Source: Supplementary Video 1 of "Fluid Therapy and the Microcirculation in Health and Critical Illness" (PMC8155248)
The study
A review of how the smallest blood vessels (arterioles, true capillaries and venules) are built and regulated in health, trauma, haemorrhage and sepsis, how fluid therapy affects them, and how they can be monitored directly at the patient's side.

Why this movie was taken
It is the healthy-dog example in a set of three clips; the other two come from a dog with haemorrhagic shock and a dog with septic peritonitis. It was made by sidestream dark-field microscopy, using a hand-held device placed on a mucosal or serosal surface. The device emits green light (530 nm), which haemoglobin absorbs, so red blood cells appear dark on a lighter background. No dye is described; the contrast comes from the red cells, and the vessel wall is not labelled. Single greyscale panel, 720 by 480 pixels, 241 frames. The tissue site, frame interval and scale are not stated, and no clock or scale bar is visible in the frames supplied.

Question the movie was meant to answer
In a healthy dog, what vessels can be seen in the field, how densely are they arranged, and how does blood move through vessels of different sizes?

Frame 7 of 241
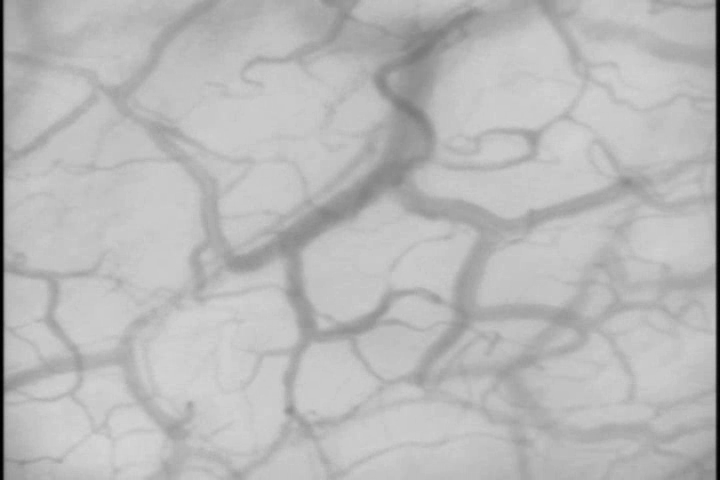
This is the terminal blood supply of a healthy dog's mucosal or serosal surface. Arterioles set the inflow by changing the tone of their smooth muscle, capillaries one red cell wide exchange oxygen and solutes with the tissue, and venules collect the blood and return it. Haemoglobin absorbs the green light, so each dark line is a column of red cells; the vessel wall and the plasma at its edge go unseen, and a capillary without red cells would be invisible. The clip asks how many of these vessels carry cells in health and how blood moves through each size.

At this moment the network is well filled. A broad trunk, probably a collecting venule, joins several branches that link into a polygonal mesh, and a narrower winding vessel overlaps its upper part. A slender, paler vessel runs alongside the trunk and could be its partner arteriole, though only flow direction can separate inflow from drainage: venules gather blood from branches, arterioles distribute it. Hair-thin capillaries cross the tissue islands between the larger vessels, some faint because they hold few cells or lie out of focus. The larger columns look continuous, without obvious empty stretches, which fits good perfusion, but a single frame cannot show that blood is moving.

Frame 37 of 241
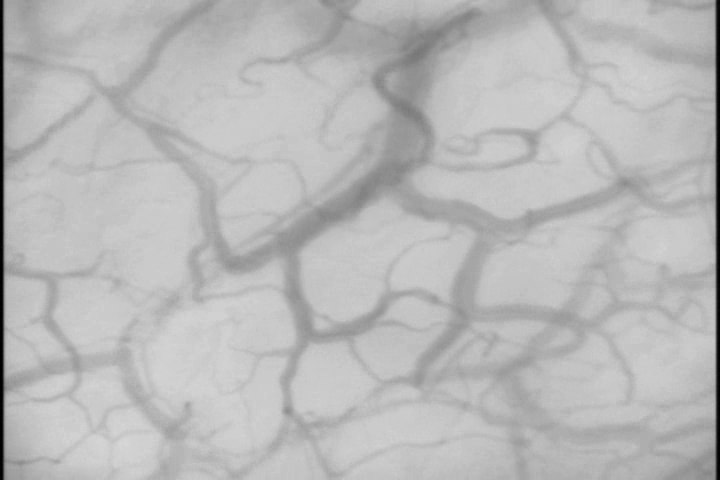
Red cells are being shared unevenly between the vessels of this network, and one connecting segment is losing part of its load. The curved vessel that links the broad vessel at lower left with the small winding branch below the trunk began as a nearly continuous column. At about frame 16 a pale gap opens at the broad vessel's bend, and the cells cut off by it form a dark clump that shuttles slowly to and fro beside the bend. Beyond mid-link, sparse cells keep moving toward the trunk's elbow at about 5 to 8 pixels per frame. The half nearer the bend is therefore almost stagnant, and the moving cells beyond it probably enter from a fine vessel joining partway along.

Elsewhere cells climb the left limb of the central polygon and divide where it meets the trunk. Some run up the trunk, which also receives the polygon's upper limb, so it is a collecting venule. Others turn back through the elbow at about 13 pixels per frame and ascend the long vessel, a separate outflow.

The trunk and main mesh keep their width and filling, giving no sign of a general fall in perfusion. The tissue hardly moves, so a change in probe pressure is an unlikely cause here.

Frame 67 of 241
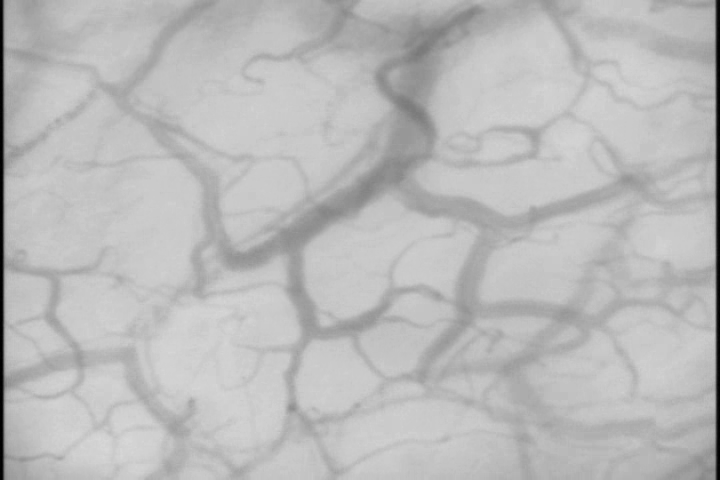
Red cells arrive in the side branch in separate trains, so uneven sharing of cells now shows in two places on the left of the network. The side branch joining the upper end of the long vessel was an even column. A cell-poor stretch enters it near frame 62, and by frame 67 the branch is a narrow row of dark clumps separated by paler gaps, probably small groups of cells spaced by plasma. The clumps and gaps travel toward the long vessel at about 10 pixels per frame, so this is flowing blood with fewer cells, and neither defocus nor a stalled vessel.

The curved link at lower left has lost still more cells. Its remaining clump stays beside the broad vessel's bend, shifting slightly forward and back, while the far half still carries sparse cells toward the elbow. The lower limb feeds the broad vessel round the bend, and that path stays filled, so most cells there bypass the link, which is open but nearly idle at that end.

The trunk and central mesh keep their width and filling, and the elbow keeps its speed of about 13 pixels per frame. This favours local redistribution, from phase separation and shifting pressures at junctions, over a general fall in perfusion.

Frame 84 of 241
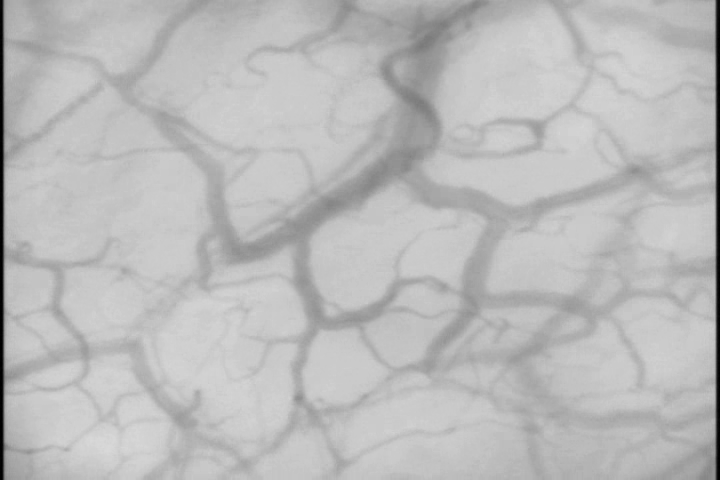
Blood begins to shift between two routes at the end of this interval, as the tissue starts to slide under the probe. Until about frame 79 cells in the far half of the curved link were moving toward the elbow, and its clump near the broad vessel's bend had started to follow. By frames 82 to 84 that movement has stopped and turned slightly back, while the long vessel darkens along its length because more cells are reaching it through the elbow. The two routes share the long vessel as an outflow, so stronger inflow through the elbow probably holds back the link. The coincidence with tissue movement makes a change in local pressure under the probe a likely trigger.

Red cells have returned to the side branch that had broken into clumps and plasma gaps. Its cell-poor stretch was carried into the long vessel and a fuller column followed it, so the thinning was a passing fluctuation in cell supply in an open, flowing vessel. The curved link remains pale and grainy, with no clear recovery.

The trunk and the central polygon keep their calibre and filling. These are draining vessels, so that argues against widespread emptying but says little about arteriolar tone.

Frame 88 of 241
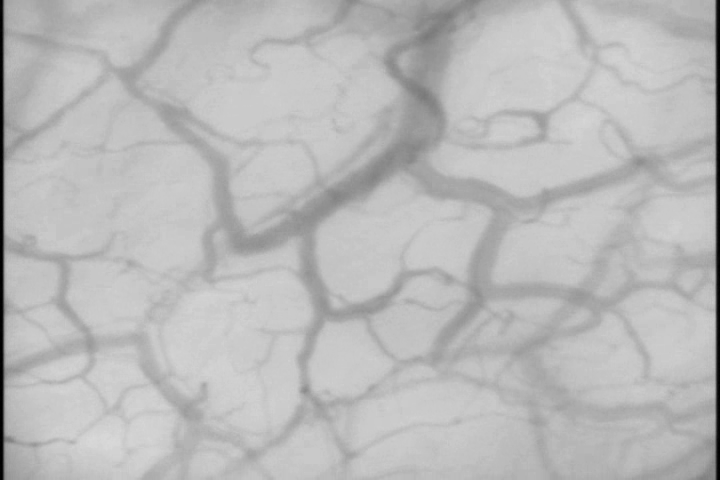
The elbow route now dominates the junction below the trunk. Over these few frames the long vessel becomes still darker with cells, and cells run through the elbow at about 18 pixels per frame, faster than before. In the curved link, sparse grains near the broad vessel's bend move back toward the bend, so this link can carry blood either way. The change accompanies the strongest tissue movement so far. The tissue shifts and shortens slightly, lower vessels moving more than upper ones, probably from breathing or probe movement, and altered pressure on these thin-walled venules is the likely cause.

The finest vessels fluctuate too. The thin wavy capillary below the central polygon, which first joined its parent vessel as a faint continuous line, now shows a pale gap near that junction, so its red cells are probably passing in short trains separated by plasma. In the tissue beside the trunk, a very faint capillary has become a dotted line, probably individual cells or small clumps, although a slight focus shift could also reveal them.

The trunk and mesh stay filled, so this small strain does not visibly empty them.

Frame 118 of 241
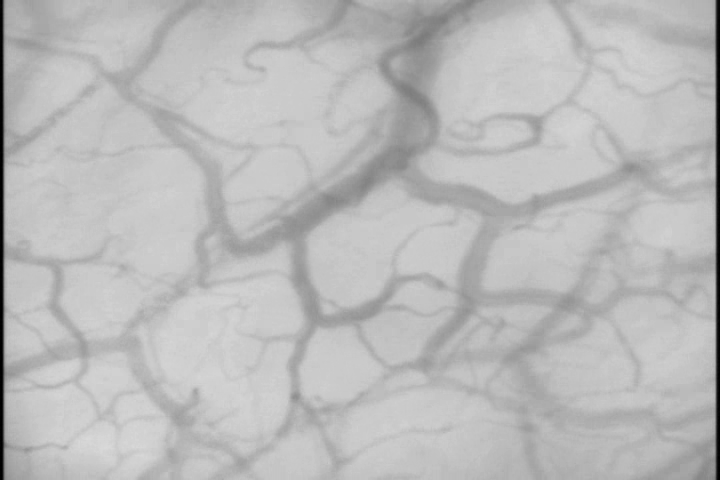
Uneven red cell supply has now reached a major vessel. Until about frame 104 the link ran slowly backward toward the broad vessel's bend, while the long vessel stayed full and the side branch ran fast. A sudden tissue jolt at frames 105 to 106, the largest single step so far, then reverses the balance. The link turns toward the elbow at about 8 pixels per frame, and its cell-poor blood pushes the elbow's dark column back by some 15 pixels, so the column ends abruptly there. That blood enters the long vessel, whose cells clear from its elbow end upward between about frames 108 and 112.

By frame 113 cells from the elbow are advancing again and enter the long vessel as a thin lane. Cells from the small winding branch form another lane beside it, with paler blood between. The long vessel has refilled, though paler than during the backward flow. It drains away from the trunk, and the pale stretch never enters the trunk.

The curved link is carrying cells again as a broad, grainy column entering from the bend. The side branch feeding the long vessel has slowed and turned grainy once more. The central polygon remains filled, so the disturbance is local; brief compression or release under the probe is its probable trigger.

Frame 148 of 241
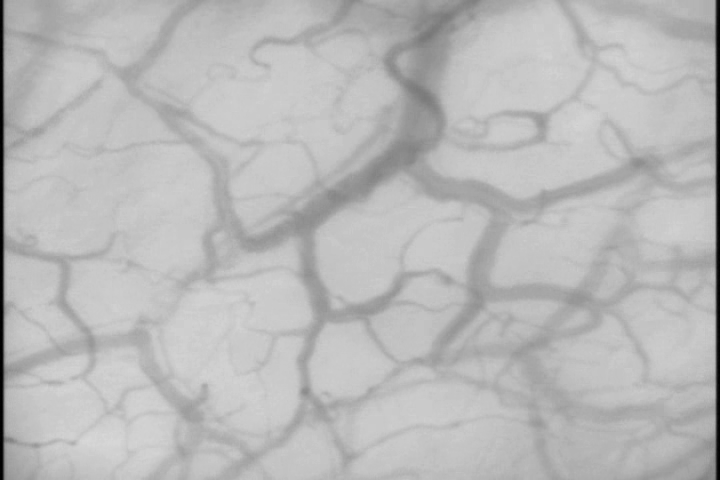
The curved link at lower left has lost its red cells again, and this time they drain back the way they came. It was a broad, grainy column at first, but a pale gap already separated it from the broad vessel's bend. The column near the bend held its place until about frame 134 and then divided. One part moved on toward the elbow, while the rest retreated as a dark clump and was mostly absorbed at the bend by frame 148, leaving a wisp. Meanwhile the far half of the link keeps flowing toward the elbow at about 6 pixels per frame. Flow leaving one segment in both directions needs an inlet between, probably the fine vessel that joins partway along. The near half thus lies between points of almost equal pressure, where cells stall and reverse easily.

The long vessel remains open but unevenly loaded, with darker lanes along its two sides and a paler one between. The lanes arise where the elbow stream meets the stream from the link and small winding branch, so converging blood runs side by side without fully mixing as it ascends away from the trunk. The trunk and central polygon stay filled, so the disturbance remains local.

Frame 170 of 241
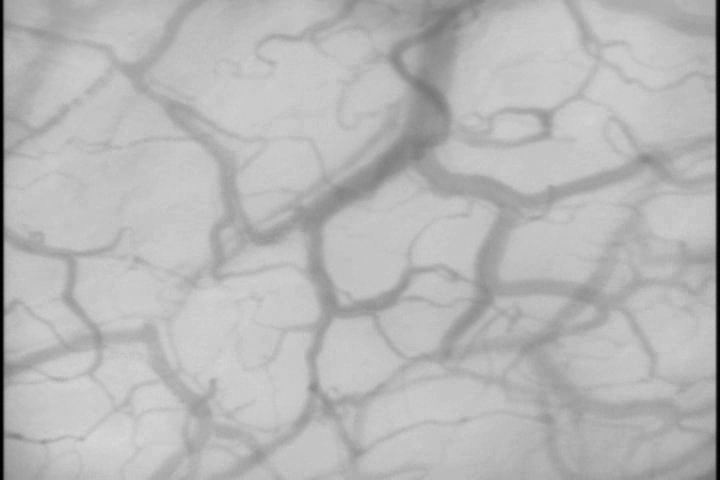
Red cells keep arriving unevenly, and the fine capillary looping beside the trunk now shows it clearly. Its appearance alternates between a beaded chain and a smoother line within a few frames, and these denser and sparser stretches travel along the loop toward the winding vessel at about 8 pixels per frame. Trains of cells are therefore alternating with plasma-rich stretches in a flowing capillary. Focus may add to the beading, but the steady travel shows that flow is the main cause.

The side branch feeding the long vessel has become beaded, with pale gaps that also travel, at about 7 to 8 pixels per frame, into the long vessel. The elbow's column is paler and narrower than before. It still moves from the trunk's junction toward the long vessel, at about 8 pixels per frame, but carries fewer cells. The near half of the curved link is almost empty of cells, its last traces drifting toward the broad vessel's bend until a new column appears there near frame 170, while the far half still delivers sparse cells to the elbow.

The trunk and central polygon keep their calibre and filling, so the shortage affects particular branches and spares the main drainage.

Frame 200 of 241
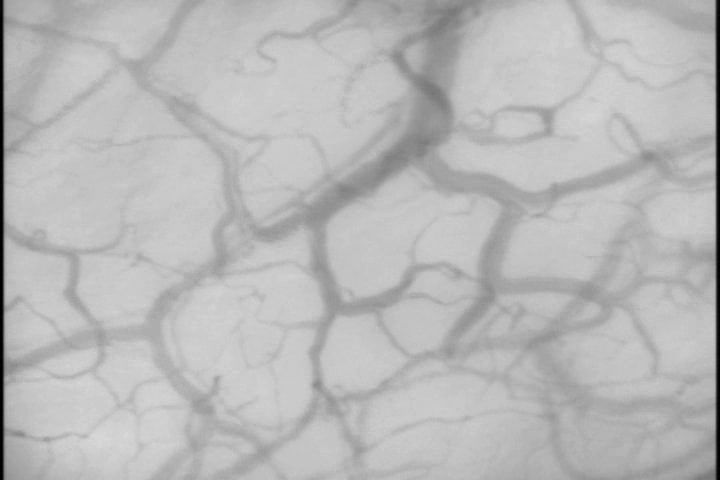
Red cells have re-entered the curved link as an advancing front. The column starts as a short stub at the broad vessel's bend by about frame 174, lengthens by 180, reaches partway round the curve by 185, and fills the link to the small winding branch by about 195. The front moves at about 3 pixels per frame, and cells beyond it run toward the elbow at more than 10 pixels per frame. Pressure at the bend has probably risen relative to the far end. A pale, grainy strip continues to the elbow, so some cells reach the long vessel there, and others can ascend the small winding branch.

The elbow answers in the opposite sense. Its cells slow to about 4 to 6 pixels per frame, and from about frame 187 a pale stretch starts at its junction with the trunk and travels toward the long vessel by about 193. As the link supplies more of the shared outflow, the elbow draws less blood from the polygon's left limb, and a slow branch tends to receive disproportionately few cells (PMC6941945).

The beaded side branch is nearly continuous again, while the fine capillary beside the trunk is back to dots. The central polygon keeps its calibre and filling, so supply is still varying locally.

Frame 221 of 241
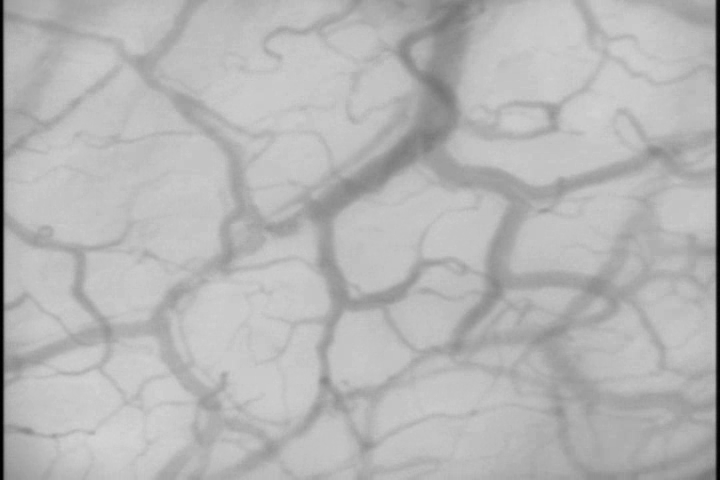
The elbow between the trunk and the long vessel is again losing its red cells. Its column, already thin at frame 200, breaks into pale stretches and dark clumps that travel from the trunk's junction toward the long vessel, slowly, at about 3 to 6 pixels per frame. By frame 221 it is pale and grainy with a dark clump, while the trunk stays dark from the point where the central polygon's left limb joins it. That limb feeds both, and nearly all its cells probably now run up the trunk while the slow elbow takes mostly plasma. This fits the tendency of the slower daughter branch to receive few cells (PMC6941945).

The curved link stays filled with cells up to the small winding branch, with a grainy strip beyond it reaching the elbow, and cells in it run at about 12 pixels per frame. It is therefore the stronger supplier of the long vessel for now. Near frame 217 cells beside the broad vessel's bend stop advancing, and the tissue begins a large shift at about 220.

The fine capillary beside the trunk is again nearly a continuous line. The central polygon keeps its calibre and filling, so the supply problem remains local.

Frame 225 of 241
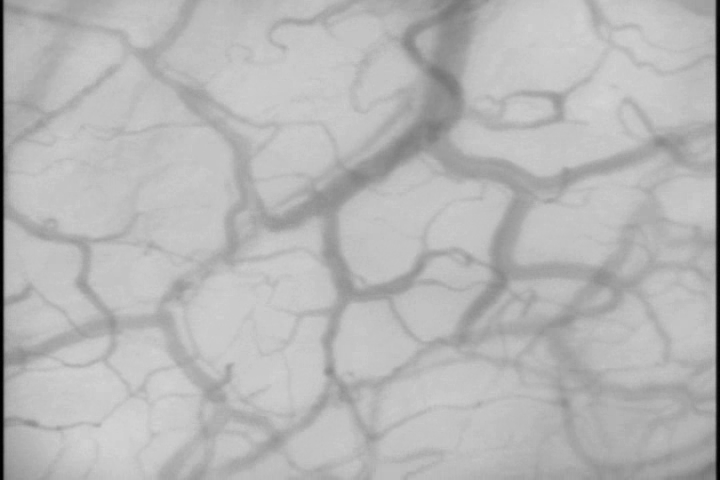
Red cell supply has switched quickly at the junction below the trunk: the elbow refills while the curved link begins to empty. Cells in the elbow speed up from about 3 to 14 pixels per frame at frame 221, and by 223 to 225 a dense column has advanced from the polygon's junction with the trunk through the elbow toward the long vessel. Over the same few frames cells beside the broad vessel's bend start to move back toward it as a dark clump, the link beyond them turns pale and grainy, and the patch of cells between the link and the elbow largely clears. Most of the link's cell content remains at this point, so it is only starting to empty.

The two streams compete for one outflow, the long vessel. When the elbow draws more blood from the polygon's left limb it also receives more cells, and inflow through the link falls. The switch coincides with a strong tissue shift of about 3 pixels per frame, as at the earlier reversals near frames 82 and 105, so a change of local pressure under the probe is the likely trigger.

The broad vessel's bend and the central polygon remain filled, again pointing to local redistribution.

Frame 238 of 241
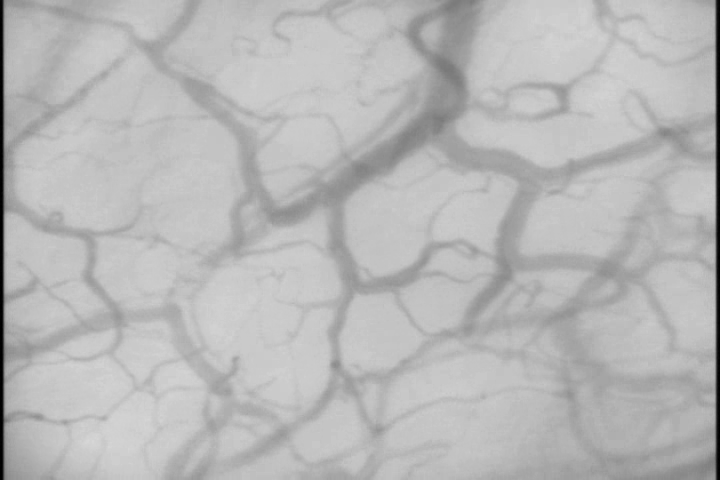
The exchange between the two streams below the trunk has gone further: the curved link has lost most of its remaining red cells, while a solid column runs from the polygon's junction with the trunk through the elbow into the long vessel at about 13 to 15 pixels per frame. The dark clump near the broad vessel's bend retreats into the bend at 2 to 3 pixels per frame, and only a wisp remains by 234 to 238, although the bend stays filled. In the far half of the link, sparse cells still move toward the elbow at about 5 pixels per frame. The link thus empties in both directions from its middle, with slow plasma-rich flow left inside it and the elbow now dominating supply to the long vessel. The side branch feeding that vessel also runs faster, so the shared outflow is probably drawing more strongly.

The fine capillary beside the trunk turns from a nearly continuous line to dots again, probably a sparser train of cells, though focus may contribute.

The trunk and central polygon keep their calibre and filling through another small tissue shift. Near the end of the clip, this healthy network therefore remains well filled overall, with fluctuating cell supply in particular links and capillaries.

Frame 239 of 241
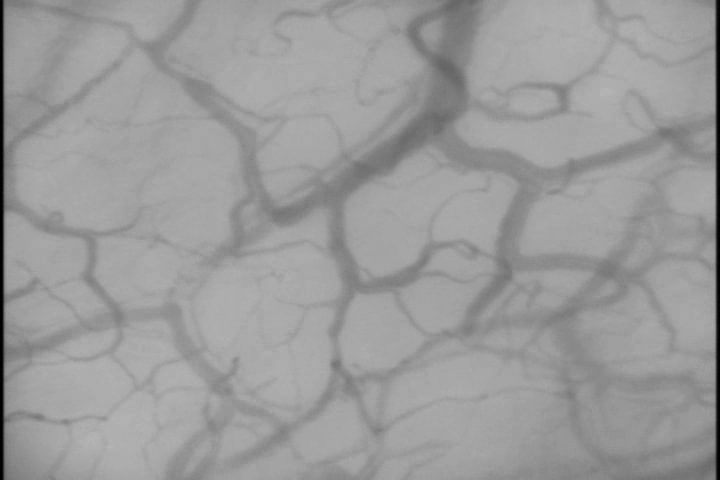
The network's blood distribution does not visibly change over this single frame. The whole field darkens, with tissue and vessels dimming together, so this is a change in illumination or an edited fade and not more blood entering the tissue.

The competing streams below the trunk stay as they were: the elbow and long vessel carry a solid column of red cells, the broad vessel's bend is filled, and the curved link between them holds only a wisp near the bend. The link's cell-poor state therefore persists to this point, probably with plasma or very slow flow inside it, though its earlier refills suggest it is still open. The fine capillary looping beside the trunk looks somewhat more continuous than its previous dots, perhaps as a denser train of cells passes, but one frame cannot separate that from focus or contrast.

The trunk and central polygon keep their calibre. They are draining vessels, so this says little about arteriolar tone.

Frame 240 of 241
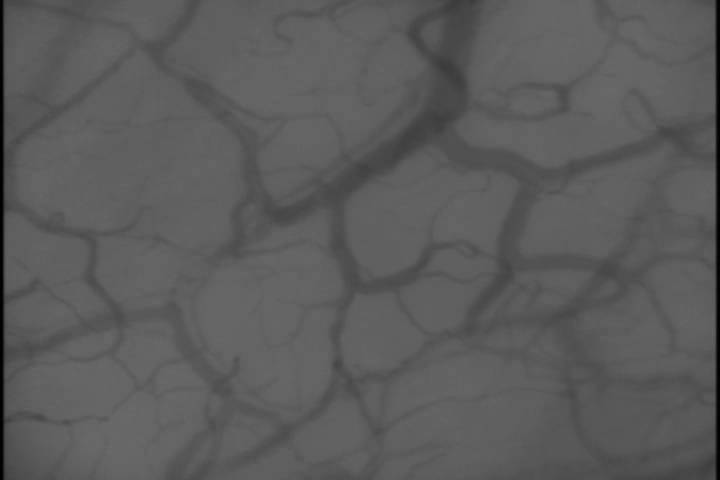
The blood distribution does not visibly change in this frame. Tissue and vessels dim together again, so this is most likely the clip's closing fade, and the finest capillaries look fainter because contrast is lost, which is no sign that they have emptied. The trunk, elbow and long vessel still hold a continuous column of red cells, the broad vessel's bend is filled, and the curved link between them holds only a wisp near the bend, so the link ends the readable part of the clip poor in cells.

Over the whole clip, the trunk and central polygon stayed filled at steady calibre, while the link, side branch, elbow and fine capillaries lost and regained cells. Flow reached the trunk from the polygon, part of it turned through the elbow, and the long vessel drained the elbow and link away from the trunk. The balance between these two inflows switched near frames 82, 105 and 221, each time as the tissue shifted, so pressure under the probe probably contributed. The link itself ran in either direction. Speeds can be compared only in pixels per frame, since the frame interval and scale are not given.

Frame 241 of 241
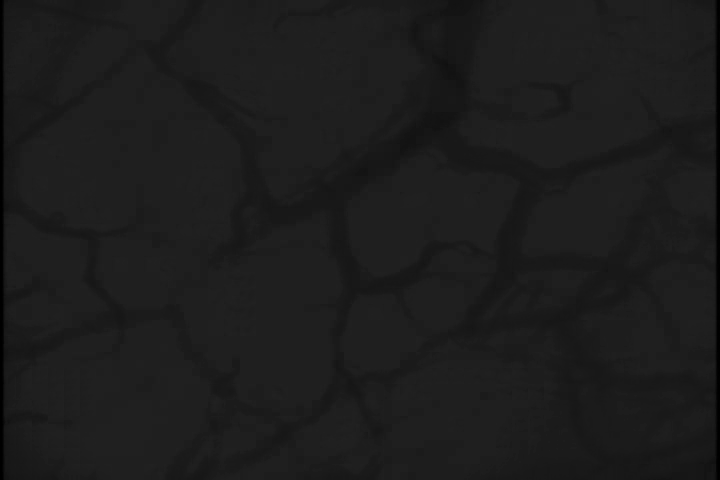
The network shows no readable change in its blood supply here: the clip's closing fade takes the field almost to black, and the finest capillaries drop out with the contrast, so their disappearance does not mean they have lost red cells. The larger columns can still be traced where they were one frame earlier. The trunk, the long vessel joining it at the elbow, the central polygon and the broad vessel's bend all remain filled with red cells. The curved link cannot be judged at this light level, so its last reliable state is the cell-poor wisp of the preceding frames.

The trunk and polygon carry blood toward a common outflow and are therefore mostly venules, so their steady calibre argues against widespread emptying but says little about arteriolar tone.

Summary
This is the terminal blood supply of a healthy dog's mucosa or serosa. In such beds arterioles set inflow, capillaries exchange oxygen and solutes, and venules drain. Only red cells give contrast, so a pale segment may still carry plasma. The central polygon drains into the trunk, a collecting venule, and both stayed filled at steady calibre throughout (frames 7 to 238), while smaller links gained and lost cells. At the trunk's lower end part of the blood from the polygon's left limb turned through the elbow into the long vessel, which carried it away from the trunk.

The curved link at lower left, a second inflow to the long vessel, lost contact with the broad vessel's bend at frame 16 and was sparse by 67. It ran backward from about 82 to 104, took cells from the bend after 105, drained back by 148, refilled between 174 and 195, and emptied again by 238. The elbow's column was pushed back at 105 to 108 by the link's cell-poor blood, thinned from about 168 to 221, and was solid again by 225. Switches near 82, 105 and 221 coincided with tissue shifts, so probe pressure or breathing probably moved blood between routes. The final darkening is a fade.

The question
The movie answers much of this. It shows a dense, well-filled mesh: a collecting trunk, converging venules, and fine capillaries crossing the tissue islands. A slender vessel beside the trunk may be an arteriole, but its flow could not be read. Dark vessels cover about 18% of the field. The same measure gives about 9% in the shock clip and 13% in the septic clip, but scale, site and fields are unmatched, so this is only descriptive.

Larger vessels carried continuous columns at roughly 30 pixels per frame in the trunk and about 50 or more in the polygon limbs and long vessel; these fast values are approximate. The elbow moved at about 3 to 22 pixels per frame outside its brief reversal, the side branch at 7 to 15 and the looping capillary at about 8, as trains of cells separated by plasma. The link ran in either direction. Real speeds and density need the missing frame interval and scale.

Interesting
First, the elbow and link competed for one outflow. Their speeds varied inversely (rank correlation about -0.8), and the elbow held fewer cells when it was slow, as expected if a slower branch draws less than its share of cells (PMC6941945). Models predict that a redundant vessel joining two flow branches can be unstable or oscillate (PMC9270315), but here the switches followed tissue movement. Recordings at controlled probe pressure would separate these causes.

Second, the long vessel carried dark lanes with a paler one between (113 to 148). They began where the elbow stream met the link and small winding branch, so converging streams ran side by side without fully mixing. Confidence is good, since the lanes can be traced to their sources. A plasma dye would show what the pale lane contains.

Third, the link emptied in both directions from its middle (134 to 150, and 224 to 235), one part flowing to the elbow and one back to the bend. A fine vessel probably enters there, though its own flow was not readable. A single-frame count of filled vessels could therefore mislead even in health, because an open vessel may be cell-poor for many frames.

